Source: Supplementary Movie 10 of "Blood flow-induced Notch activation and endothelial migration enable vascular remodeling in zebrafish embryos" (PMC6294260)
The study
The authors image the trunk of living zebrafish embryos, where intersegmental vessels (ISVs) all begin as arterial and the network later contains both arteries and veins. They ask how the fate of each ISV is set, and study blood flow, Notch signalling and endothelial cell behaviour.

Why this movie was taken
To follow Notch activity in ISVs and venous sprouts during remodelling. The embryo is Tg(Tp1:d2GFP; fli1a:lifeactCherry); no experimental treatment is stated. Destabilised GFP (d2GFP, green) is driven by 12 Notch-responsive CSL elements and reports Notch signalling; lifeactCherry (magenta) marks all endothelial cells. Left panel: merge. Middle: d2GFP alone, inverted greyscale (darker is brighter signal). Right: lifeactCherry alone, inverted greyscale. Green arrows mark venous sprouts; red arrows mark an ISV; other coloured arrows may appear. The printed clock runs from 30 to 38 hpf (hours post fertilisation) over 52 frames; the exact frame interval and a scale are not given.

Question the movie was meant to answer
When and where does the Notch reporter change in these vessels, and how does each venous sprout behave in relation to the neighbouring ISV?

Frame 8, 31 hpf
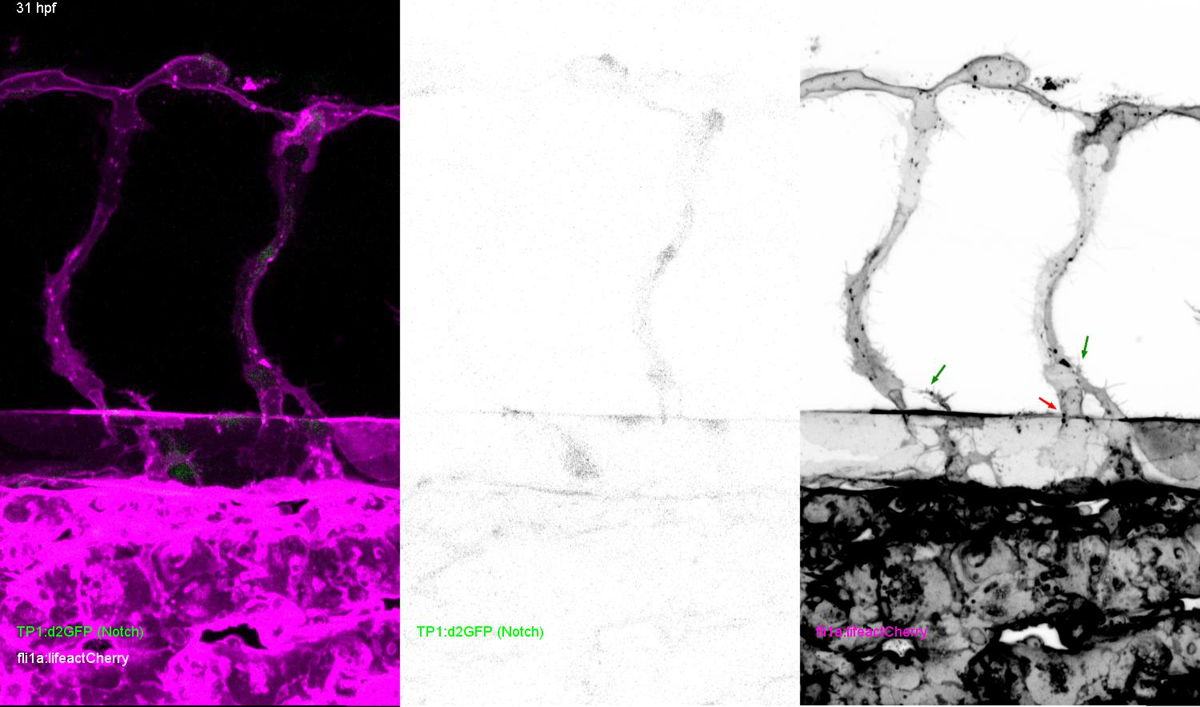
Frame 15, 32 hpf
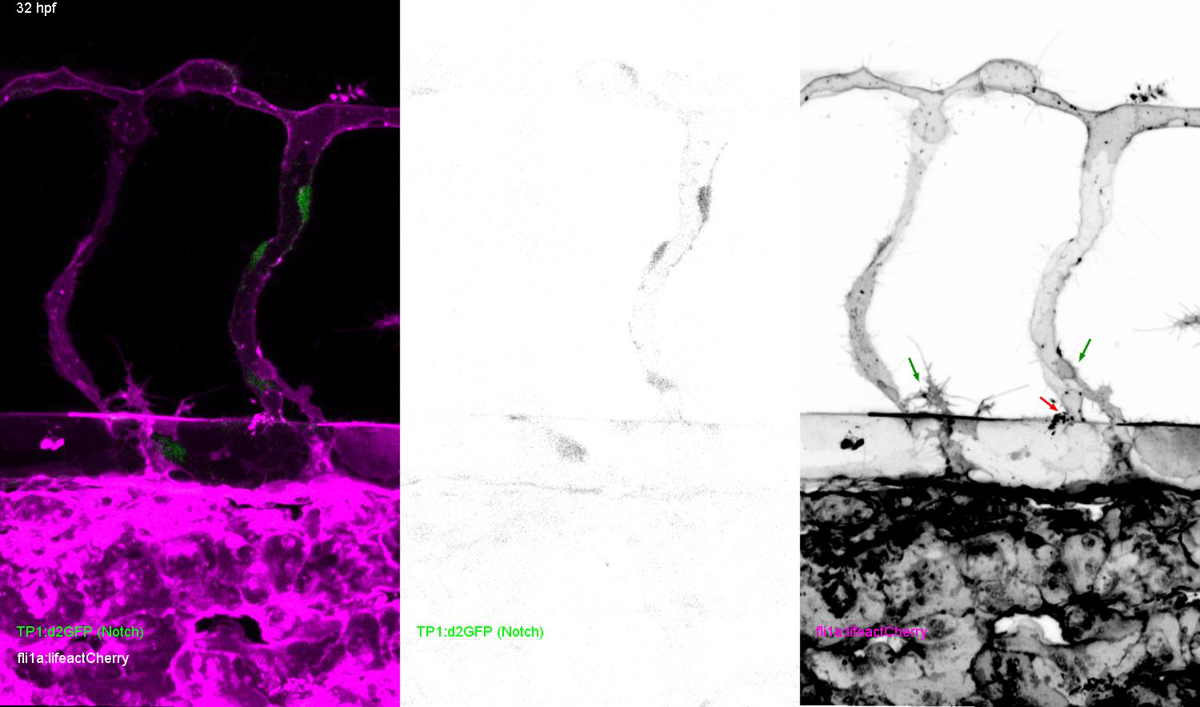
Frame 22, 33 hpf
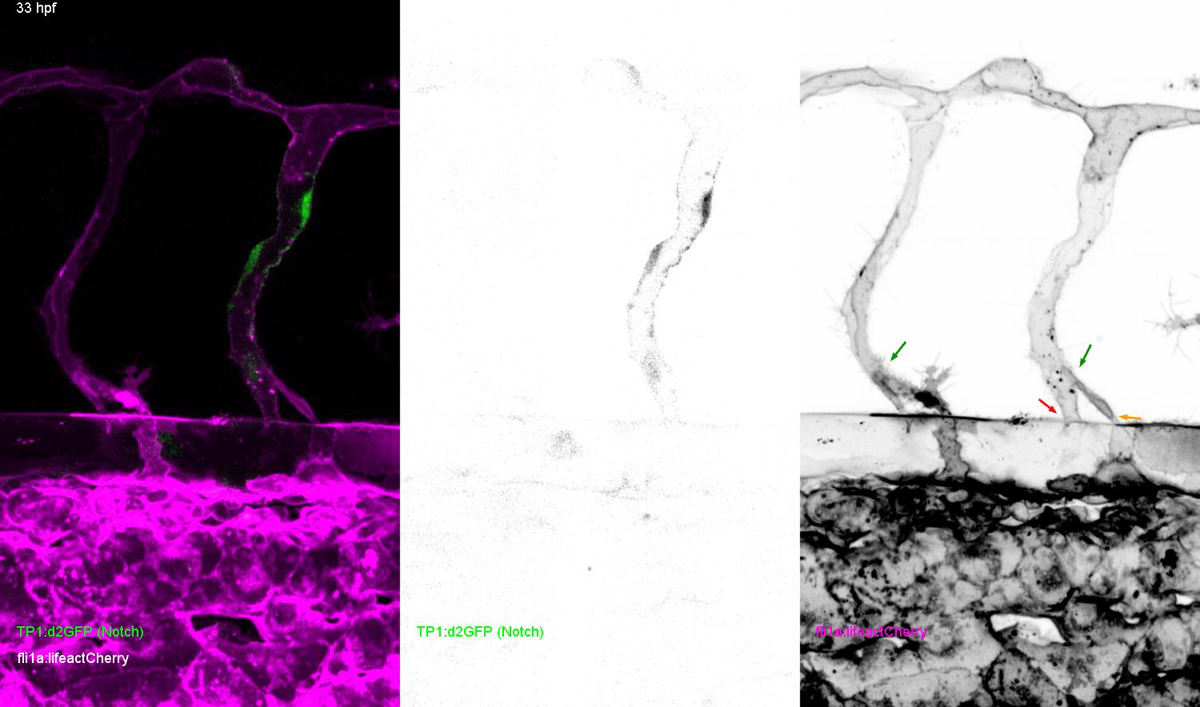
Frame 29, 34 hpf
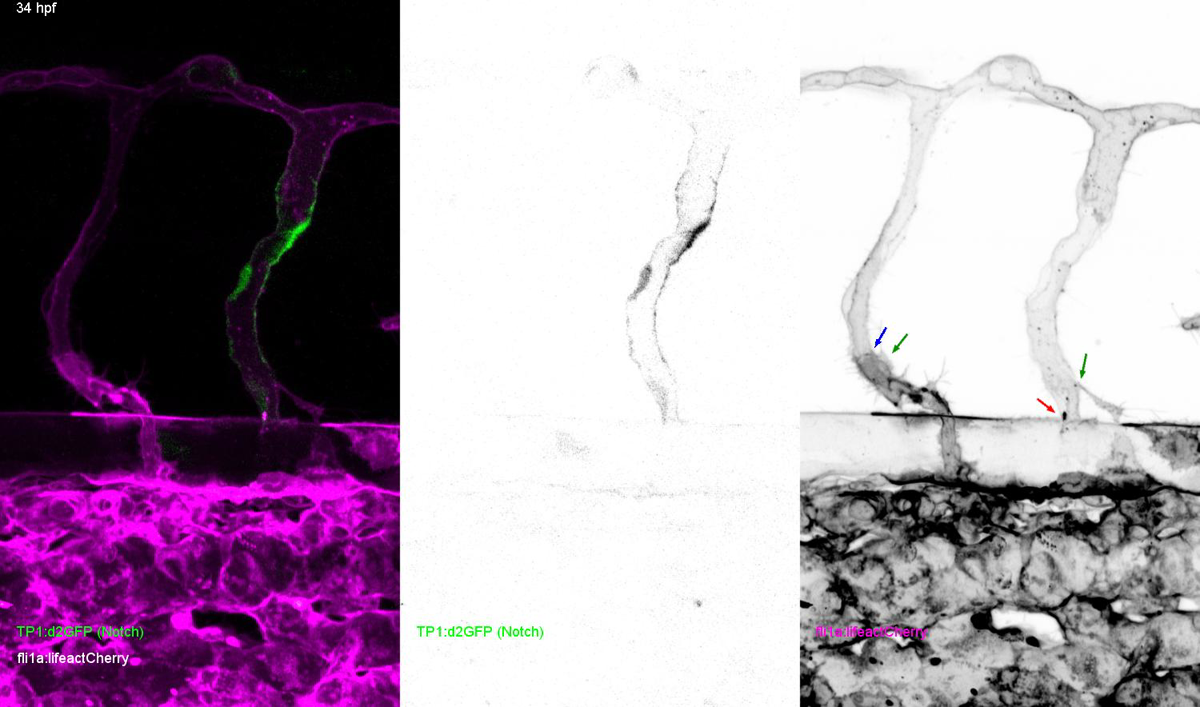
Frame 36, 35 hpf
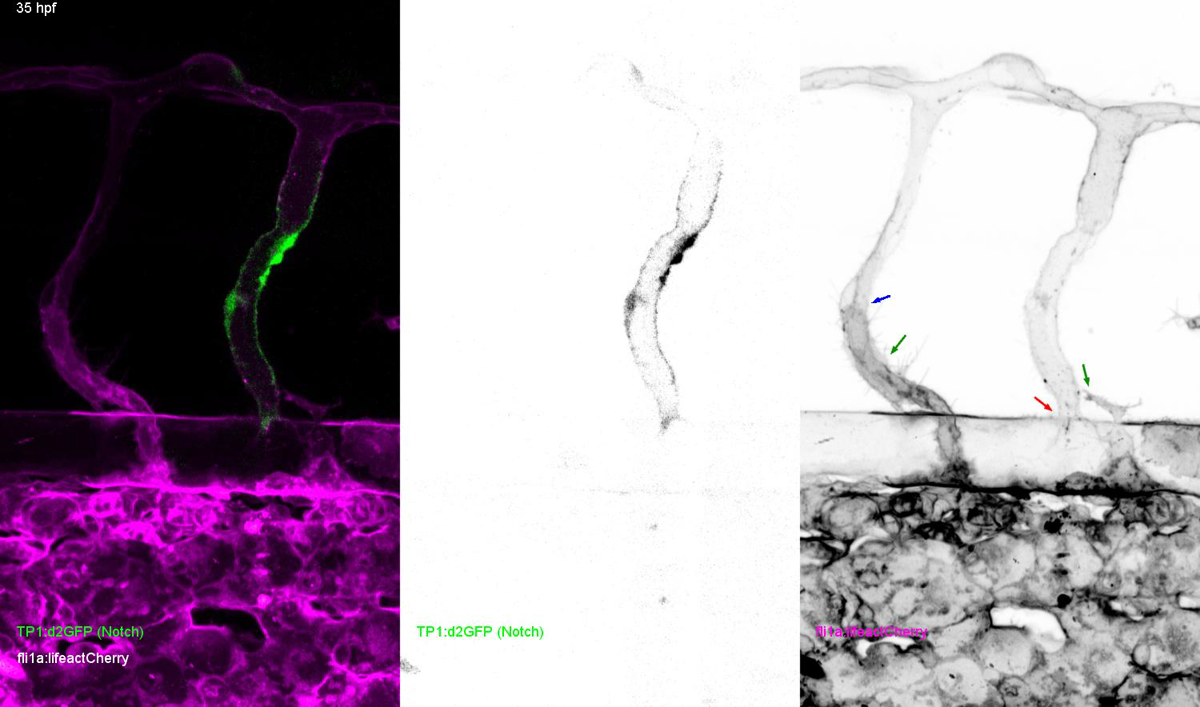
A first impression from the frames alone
The sprout's foothold seems to slide toward the aorta with the moving wall as its lumen collapses. Seen: between 32 and 35 hpf the upper attachment of the right sprout appears to shift ventrally, in the same direction and period as the Tp1-positive wall cells. Meanwhile the link thins to a thread and the sprout bulk settles at the aortic roof. Inference: ventrally moving Notch-active cells may carry the junction downward, compress the sprout and shear or resolve the contact. That would be a mechanical route from Notch-biased migration to loss of the venous link. By-eye landmarks in a projection make this tentative.

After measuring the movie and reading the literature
Failing vein sprout narrows rather than slides
In one filmed event, a vein sprout that briefly joined a developing artery thinned at a nearly fixed spot while the artery's wall cells moved down past it, giving no sign that those cells dragged the junction toward the aorta.

The causal tests the proposal needs (junction markers in 3D, ablation, blocked migration) cannot be run on this movie. What follows is one event.

The right venous sprout joins an intersegmental artery, opens a lumen, thins and lets go between about 32 and 35 hpf. The first reader saw its attachment slide toward the aorta with Notch-active wall cells and proposed that these carry the junction and collapse the sprout.

Parts are real. The sprout's dorsal limit recedes by roughly 30 px, and the link narrows from about 20 to 6-8 px. Two of two upper Tp1-positive bodies travel some 70 px ventrally by the end. The aortic roof is stable.

The slide is not seen in the measurable contact. Just outside the arterial wall, its midpoint lies within 3 px of its median in 18 of 20 frames. The upper edge descends while the lower edge rises, and an imposed slide of 0.8 px per frame is recovered. Against this, a residual ventral trend of 0.13 +/- 0.06 px per frame remains over frames 12-31, 2-3 px in total, though it vanishes within error from frame 15 or 20. The part of the overlap lying over the artery cannot be measured this way. The authors' own green arrow moves ventrally and may add to the impression.

The order of events also argues against drag. The dark lumenised body shifts toward the aorta in frames 16-24. Over that time the one Tp1-positive cell beside the contact stays put or drifts dorsally. It moves at frames 28-30, past a contact already reduced to a thread, and ends at the aortic mouth.

A limited version survives. That passage, and the arrival of the Tp1-positive wall, coincide with the thread's fading at frames 31-33. Arterial cells may help finish the separation, but only timing is seen. The left sprout, on an artery without visible reporter, stays connected; that single contrast cannot separate flow, Notch and mechanics. No other opened movie shows a comparable detachment.

The source paper shows the lumen and detachment. Geudens et al. (PMC6737902) report that most future arterial vessels make and lose such a connection, with arterial cells biased ventrally. Pruning by lumen collapse, withdrawal and last-contact resolution is established. Side point: ventral Tp1 movement here and in 2 of 2 arterial vessels of Movie 11, mixed in Movie 9, sits awkwardly with the statement that arterial cells do not migrate in arterial vessels, although Supplementary Fig. 3b includes some upstream movers.

Verdict: thinning and detachment real; sliding not seen; pulling not supported.

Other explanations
1) Ventrally moving wall cells drag the junction and collapse the sprout (about 7%). For: same period and direction as 2 upper Tp1 bodies and the receding dorsal limit; a 2-3 px residual ventral trend. Against: midpoint nearly fixed, lower edge rises, nearest cell static or moving dorsally during withdrawal. Two one-way trends coincide easily. The upper Tp1 cell's leading edge, invisible when GFP is dim, could act earlier than the front shows.
2) Wall rearrangement acts only at the last step, displacing or shearing the thread (about 13%). For: the basal cell passes at fr 28-30, the GFP front nears at fr 30-33 and the thread dims at fr 31-33. Against: already 6-8 px wide by fr 28; one coincidence in one event.
3) Drift, focus or bleaching (about 5% as a full account). Against: stable roof and small drift; relative half-maximum width also halves. Bleaching may exaggerate the thinning.
4) Detachment is incomplete, an open issue that fits any of these: the tip touches or nearly touches the wall again around fr 37-44 and lies close at fr 52.

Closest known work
PMC6737902 (opened, passages), Geudens et al. 2019, the nearest. Same: at least 77.5% of future arterial ISVs (40 aISVs) transiently form a lumenised, perfused connection with a secondary sprout, later lost; ECs in future aISVs polarise ventrally and stay or move slightly ventrally; directional migration is proposed to decide which branch is lost. Differs: in the passages read, no tracking of contact position or of its timing against a basal Tp1 cell.
PMC4401649 (opened, passages), Endothelial Cell Self-fusion during Vascular Pruning, 2015. Same: lumen collapse, cells leaving the branch, last contact shrinking to a single spot and resolving. Differs: subintestinal vein, with junction markers.
PMC4401640 (opened, passages), 2015: regression as anastomosis in reverse, with stenosis, retraction and resolution, including ISV-aorta disconnection. Differs: mainly retina, and the opposite ISV branch.
PMC8318303 (search result only): EC rearrangement in caudal vein pruning.
Left as new: only the order of events in this one sprout.

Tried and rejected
Outline fit for the sprout-ISV corner: unstable with filopodia or arrows, rough support only. Crotch from a fixed-threshold bright hole: biased by bleaching. Right-edge darkness kymograph: corrupted by arrows. Perpendicular width cuts: noisy where the ISV wall enters. Along-axis brightest point: too noisy for a velocity. The basal GFP peak jumps to other structures at fr 28, 31 and 42, ignored. Contact readings after about fr 45 scatter between y 385 and 404, when the signal is weak, and were not used. Rank correlation of contact and front not used: both are one-way trends.

